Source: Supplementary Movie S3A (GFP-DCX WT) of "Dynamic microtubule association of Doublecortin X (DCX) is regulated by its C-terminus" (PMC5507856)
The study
The authors express GFP-tagged DCX, full-length or lacking its C-terminal region, in living COS-1 cells (monkey fibroblast-like, no endogenous DCX). They use fluorescence recovery after photobleaching (FRAP) to measure exchange of DCX on microtubules, in normal medium and after drugs or hyperosmotic stress (0.5 M sorbitol, 1 h).

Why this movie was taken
It appears to be the no-sorbitol control of the hyperosmotic stress experiment; a separate file is captioned with sorbitol. Green is GFP fused to full-length wild-type DCX. Single panel, confocal, 63x objective, 37 °C. Protocol: ten prebleach images, a small region containing microtubule structures bleached for 1 s at full laser power, then imaging every 3 s for 60 s. The bleached region's position is not marked in the frames seen. No clock or scale bar is visible in those frames; the file has 60 frames, some repeated, so real time per movie frame is uncertain.

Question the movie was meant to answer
How does GFP-DCX fluorescence in the bleached region behave over time without sorbitol?

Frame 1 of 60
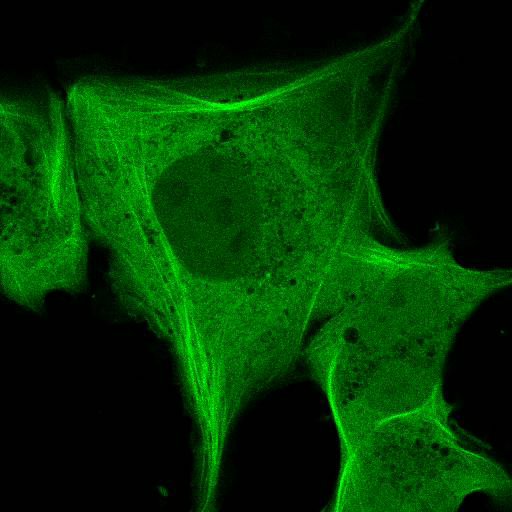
These COS-1 cells make no doublecortin of their own, so all the GFP signal comes from introduced DCX, which is split between two pools. One decorates filaments: long, often curved bundles run along the concave cell edges, sweep past the nucleus of the large central cell and converge in its tapering process. These are most likely microtubules, which DCX is known to bind between protofilaments, stabilise and, when overexpressed, bundle; without a tubulin label the frame cannot prove it. The other pool is a strong haze through the cytoplasm, probably unbound DCX plus filaments too fine or out of focus to resolve. The nucleus is dimmer, as expected for a protein of about 70 kDa that enters poorly, and small dark vacuoles or vesicles exclude it.

In other work, DCX continually binds and leaves the lattice. FRAP tests this: bleaching destroys GFP fluorescence, not necessarily the microtubules, so refilling reports unbleached DCX diffusing in and replacing bleached molecules on their sites. Fast, full return would mean brief binding; a lasting gap would mean tight retention.

No bleached patch is evident, and bundles look continuous, so this is probably the prebleach steady state, in which exchange, if occurring, is invisible. The cells are well spread, consistent with the no-sorbitol condition.

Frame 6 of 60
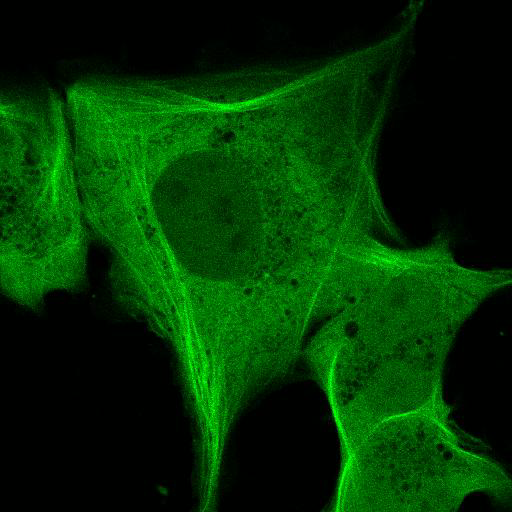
The bleach has now been made, and unbleached DCX is already replacing much of what was destroyed. Between frames 3 and 4 the middle of the bundle along the concave upper edge of the central cell, with the cytoplasm beside it, drops to about 73% of its earlier brightness, while the rest of that cell loses only a few percent. The filaments run unbroken through the dim patch, so GFP was destroyed but not visibly the microtubules. The patch fades gradually into its surroundings and is shallow, probably because mobile DCX exchanged during the pulse and before the next image.

The patch returns to about 85% in frame 5 and 89% in frame 6. The bundle's excess over the neighbouring cytoplasm also rises, from about two-thirds of its original value to 0.88 and then 0.95. Diffusing DCX filling the cytoplasm could not restore that contrast alone, so fresh DCX is most likely binding sites that bleached molecules have left. Such fast refilling implies brief binding.

The vesicles that exclude DCX also rearrange beside the nucleus, with the largest step across the bleach, probably because the pulse lengthened that interval. The other bundles keep their paths and the cells remain spread.

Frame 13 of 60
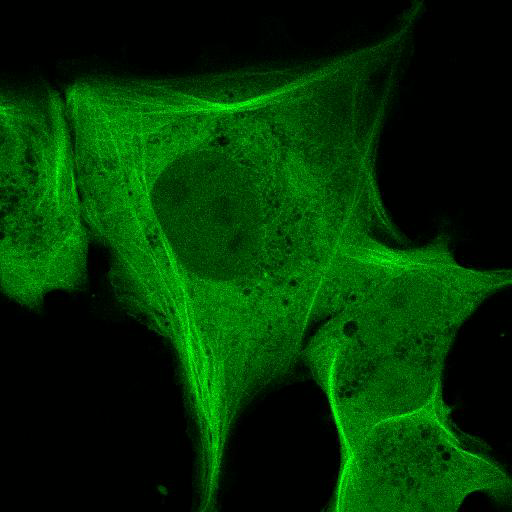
DCX in the bleached stretch of the concave upper bundle finishes most of its return, so nearly all of it there is exchangeable. Relative to the surrounding part of the same cell, the patch climbs from about 94% of its starting level to about 98% by frame 10 and then levels off, and the bundle again stands out from the cytoplasm almost as strongly as before the bleach. The quick start and slow finish fit DCX molecules that bind briefly, leave and are replaced from the diffuse pool. Diffusion from the rest of the cell may also set part of the pace, and one bleached patch cannot separate it from unbinding.

Elsewhere the small vesicles keep moving through a scaffold that holds its layout. Beside the nucleus, one vesicle leaves the little group next to the filament bundle and moves toward the upper cell edge in successive images from about frame 8 to frame 13. This stepwise displacement roughly along the filaments fits motor transport on microtubules, although drift or linked cytoplasmic flow remains possible, and a short path of one vesicle cannot decide it. The dark compartments above the nucleus also regroup, whereas the large vacuole in the neighbouring cell barely moves, probably because its size hinders it.

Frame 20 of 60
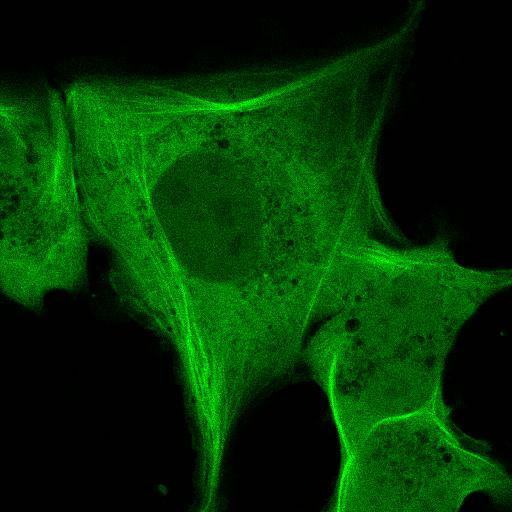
The refilled stretch of the concave upper bundle now holds its brightness, at about 98 to 99% of its starting level relative to the surrounding cell. This plateau means that bleached and unbleached DCX have largely mixed: almost none of the DCX there is held too tightly to be replaced on this time scale. From here on, steady bundle brightness again says nothing about exchange, because molecules leaving and arriving are all fluorescent.

The organelles keep shuffling while the scaffold stays in place, so cytoplasmic movement does not require the main bundles to be rebuilt. Beside the nucleus, the compact vesicle cluster gives way over successive images to a looser string parallel to the neighbouring filament bundle, again compatible with motor transport on microtubules, although vesicles entering or leaving the focal plane could contribute. Above the nucleus the dark compartments stack differently, and below it a few well-separated vesicles are replaced by a denser group. The neighbour's large vacuole shifts only slightly.

The curved bundle at the top of the lowest cell can be followed a little farther down its side, through bending, growth or a slight change of focus.

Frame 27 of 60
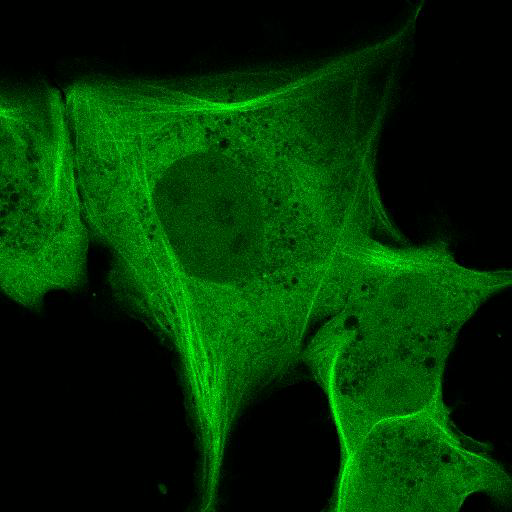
The small vesicles beside and above the nucleus regroup again, while the DCX-decorated bundles stay on their paths and the bleached stretch holds its refilled level. Between the nucleus and the flanking filaments, the loose string draws down to a few rounder vesicles over successive images. Above the nucleus and on its far side, scattered compartments become more distinct. In the neighbouring cell, a vacuole near the outer edge sharpens. In the lowest cell, the smaller of two adjacent vacuoles fades by about frame 23 while the larger keeps its place and size; with no merging seen, it probably left the focal plane. Such changes in separate cells suggest that a small focus drift adds to real organelle movement, so they need not mean new vesicles or directed transport.

The same drift probably explains why the concave upper bundle and the tapering process begin to dim away from the bleached site, while the nucleus does not dim. Fading GFP or released DCX would be less likely to spare one part and favour another in this way.

The nucleus keeps its low DCX signal and contains several still darker patches, probably nucleoli, whose dense contents would exclude the protein further.

The bundle along the neighbour's upper edge looks less finely split, probably from filament or focus shifts, because it remains bright.

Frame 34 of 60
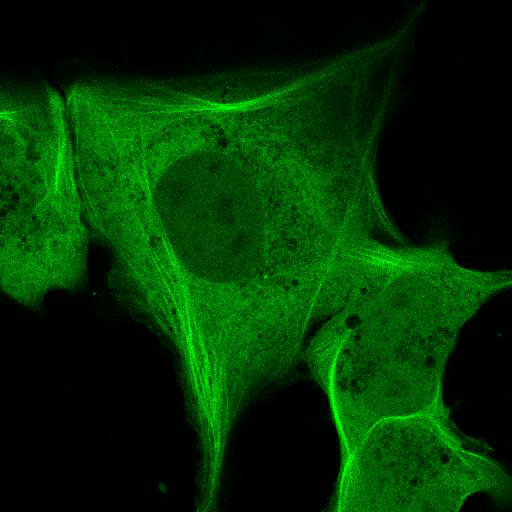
The DCX-decorated scaffold persists while the organelles beside it rearrange. Next to the nucleus, the few rounder vesicles move closer together against the filament bundle, and partway through the interval an irregular cluster appears that then looks like a small ring or crescent. The vesicles may have gathered and tethered there, or the optical plane may now cut through a curved compartment. Fusion would need continuous tracking to support it.

Compartments above the nucleus now form a more continuous string, and several vesicles in a right-hand neighbour also look ring-like. Such changes in more than one cell favour a focus shift added to real movement.

The central cell's outer parts lose signal as the left-hand cell gains it: the tapering process is now down by about a sixth from the start and the concave bundle beyond the bleached site by about a quarter, whereas the left-hand cell is about 6% brighter and the nucleus unchanged. This opposite behaviour points to a drifting focal plane, or thin edges changing height, more than to DCX leaving its microtubules. The refilled bleach site dims only in step with the cell around it.

The bundle along the upper-right neighbour's edge again resolves into separate strands, so its filaments had probably blurred together without losing DCX. The cells stay spread.

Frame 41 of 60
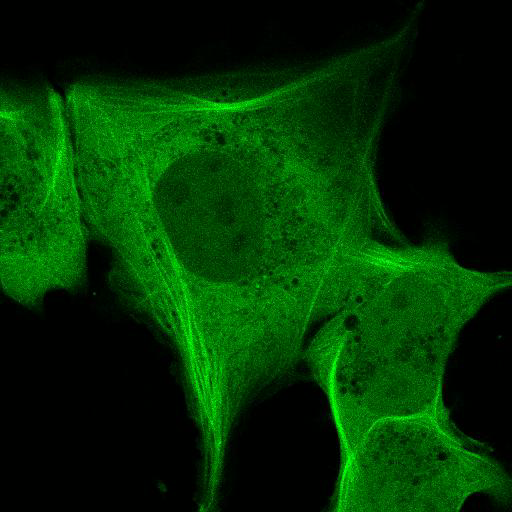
The filaments in the left-hand cell shift while the larger scaffold holds. Its DCX-rich bundle beside the cell border loosens and its middle dims by about a tenth through frames 36 to 40, then partly brightens by frame 41. A thin strand from its lower end reaches inward in several images across the interval, sometimes clear and sometimes faint, so it probably bends or crosses the focal plane without steady extension. Splayed, moving filaments in an unbleached cell make bending or focus the better explanation; DCX unbinding cannot be ruled out, but this is not a measure of exchange.

Beside the central nucleus, the ring-like compartment opens into an elongated group and then into a few distinct vesicles along the filament bundle. This weakens the fusion reading: separate vesicles probably clustered there, perhaps tethered to microtubules, before spreading out. A further nucleolus-like dark patch becomes clear in the nucleus, again suggesting focus drift on top of organelle movement.

The refilled stretch of the concave upper bundle shows no new gap, and the cells stay spread, as expected without sorbitol.

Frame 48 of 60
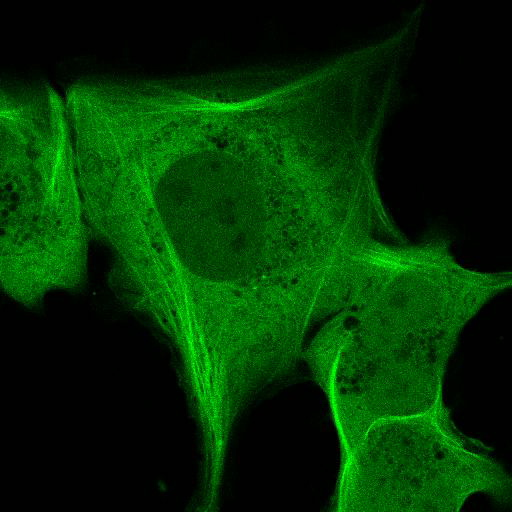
The flexible ends of the filaments keep moving while the DCX-rich bundles hold their course. In the left-hand cell, the lower end of the bundle beside the cell border splays into several fine strands and then draws together again, its inward strand no longer reaching as far as before. That reversal suggests the inward reach was probably bending or a focus change, not lasting microtubule growth. Its upper part stays bright throughout, which argues against wholesale DCX release.

Beside the central nucleus, the vesicles thin to a couple, reappear as a short column along the filament bundle, then spread out again. Short-range motor movement along microtubules could do this, as could vesicles crossing the focal plane. Vesicles in both right-hand cells also become less distinct, which favours some focus drift.

The stretch of the concave upper bundle that was bleached remains refilled, as bright relative to its surroundings as it was on the plateau. No part of it falls dark again, as expected if the DCX arriving there now comes from a uniformly mixed pool.

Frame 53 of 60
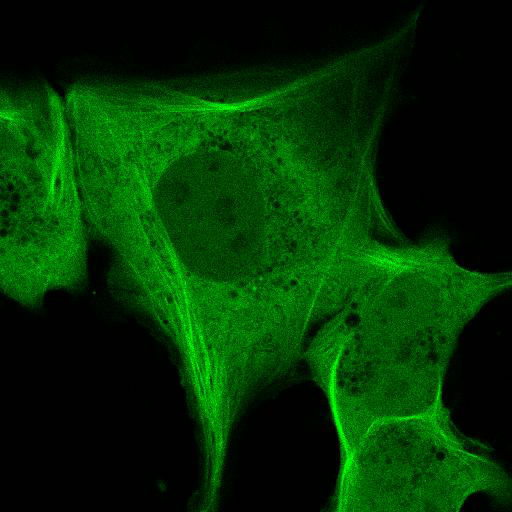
In the left-hand cell, the DCX-decorated strands at the lower end of the border bundle separate around a small dark compartment. It is faint at the start of the interval, distinct by frame 50, and persists, with a bright strand on either side. Most likely a vesicle has entered or come into focus between microtubules, perhaps carried by a motor, with the flexible filaments bending around it; the strands could also simply have parted there. It is the size of nearby vesicles, lies in a cell that was not bleached and does not refill, so it has nothing to do with photobleaching.

Beside the central nucleus, the paired vesicles give way to a looser string of smaller profiles along the filaments. Vesicles below that nucleus and in the right-hand neighbour become crisper again, so part of the change is probably refocusing.

The main bundles keep their course. The refilled stretch of the concave upper bundle still matches its surroundings, so the exchange completed early left no lasting deficit. The tapering process and the part of that bundle beyond the bleached site stay about a fifth and a third dimmer than at the start, probably because focus moved away from these parts, since nuclear brightness is unchanged. The cells stay spread.

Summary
COS-1 cells make no DCX of their own, so the introduced GFP-DCX forms two pools: one on bundled filaments, most likely microtubules, and one diffuse in the cytoplasm. Real time is uncertain, so I give frame numbers; frames 54 to 60 repeat frame 53.

Frames 1 to 3 show the steady state. Between frames 3 and 4 the middle of the bundle along the central cell's concave upper edge is bleached. DCX refills it mostly within two images and levels off by about frame 10, while the filaments stay continuous. Exchange therefore goes on along a bundle that keeps its shape.

Organelles that exclude DCX move among the filaments: the cluster beside the nucleus loosens by frame 20, becomes ring-like by 34 and separates into distinct vesicles by 41. Motor transport, passive jostling and focus drift may all contribute. The left-hand cell's border bundle splays and regathers, then parts around a dark compartment by frame 50. From about frame 20 the central cell's tapering process and outer edge dim while its nucleus does not, probably from focus drift. The cells remain spread, as expected without sorbitol.

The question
Without sorbitol, DCX in the bleached region recovers fast and almost completely. Relative to the surrounding part of the same cell, the patch falls to 76% in frame 4, then returns to 89% in frame 5, 93% in frame 6 and 98% by frame 10, where it stays through frame 20. About half the lost signal is back one image after the first post-bleach image, and about 95% of it is eventually replaced. The bundle's excess over nearby cytoplasm recovers too (0.67, 0.88, 0.95, then about 1), so most bound DCX, not only the diffuse pool, is probably exchanged.

In the sorbitol movie the bleached bundle keeps a visible gap: by the same measure its brightest part recovers from 67% to only about 87%, or about 60% of the lost signal. That fits tighter retention or slower supply of DCX under hyperosmotic stress, but it is one cell in each condition.

The rate is a lower limit, because the bleach was shallow and some exchange probably happened before frame 4. The file holds three images before and fifty after the bleach, which does not match ten before and one every 3 s for 60 s, so I give no time in seconds. Diffusion and unbinding cannot be separated from one spot.

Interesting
1. DCX exchanges quickly although, in purified systems, its strongly cooperative binding slows its departure from microtubules [PMC9122500]. The C-terminal region may matter: in the no-sorbitol movie of the truncated protein, the same measure of the bundle reaches only about 93%. Confidence is high for fast recovery here, low for the comparison of single cells. FRAP at several expression levels and spot sizes, with a tubulin marker, would test it.

2. Vesicles repeatedly gather and spread beside the perinuclear bundle, and one moves stepwise roughly along it in frames 8 to 13. DCX-rich microtubules may serve as tracks or tethers. Confidence is low to moderate, because focus drift contributes. Rapid z-stacks with labelled lysosomes or endosomes, with and without DCX or after dynein or kinesin inhibition, would test this.

3. The bundle at the top of the lowest cell becomes a longer, smoother arch, following more of that cell's border by frame 27 and staying so through 53. It could reflect microtubule growth, bending, neighbour pressure or focus drift. I am fairly sure of the visible change but not its cause. Tubulin, EB and membrane labels in three dimensions would distinguish these.

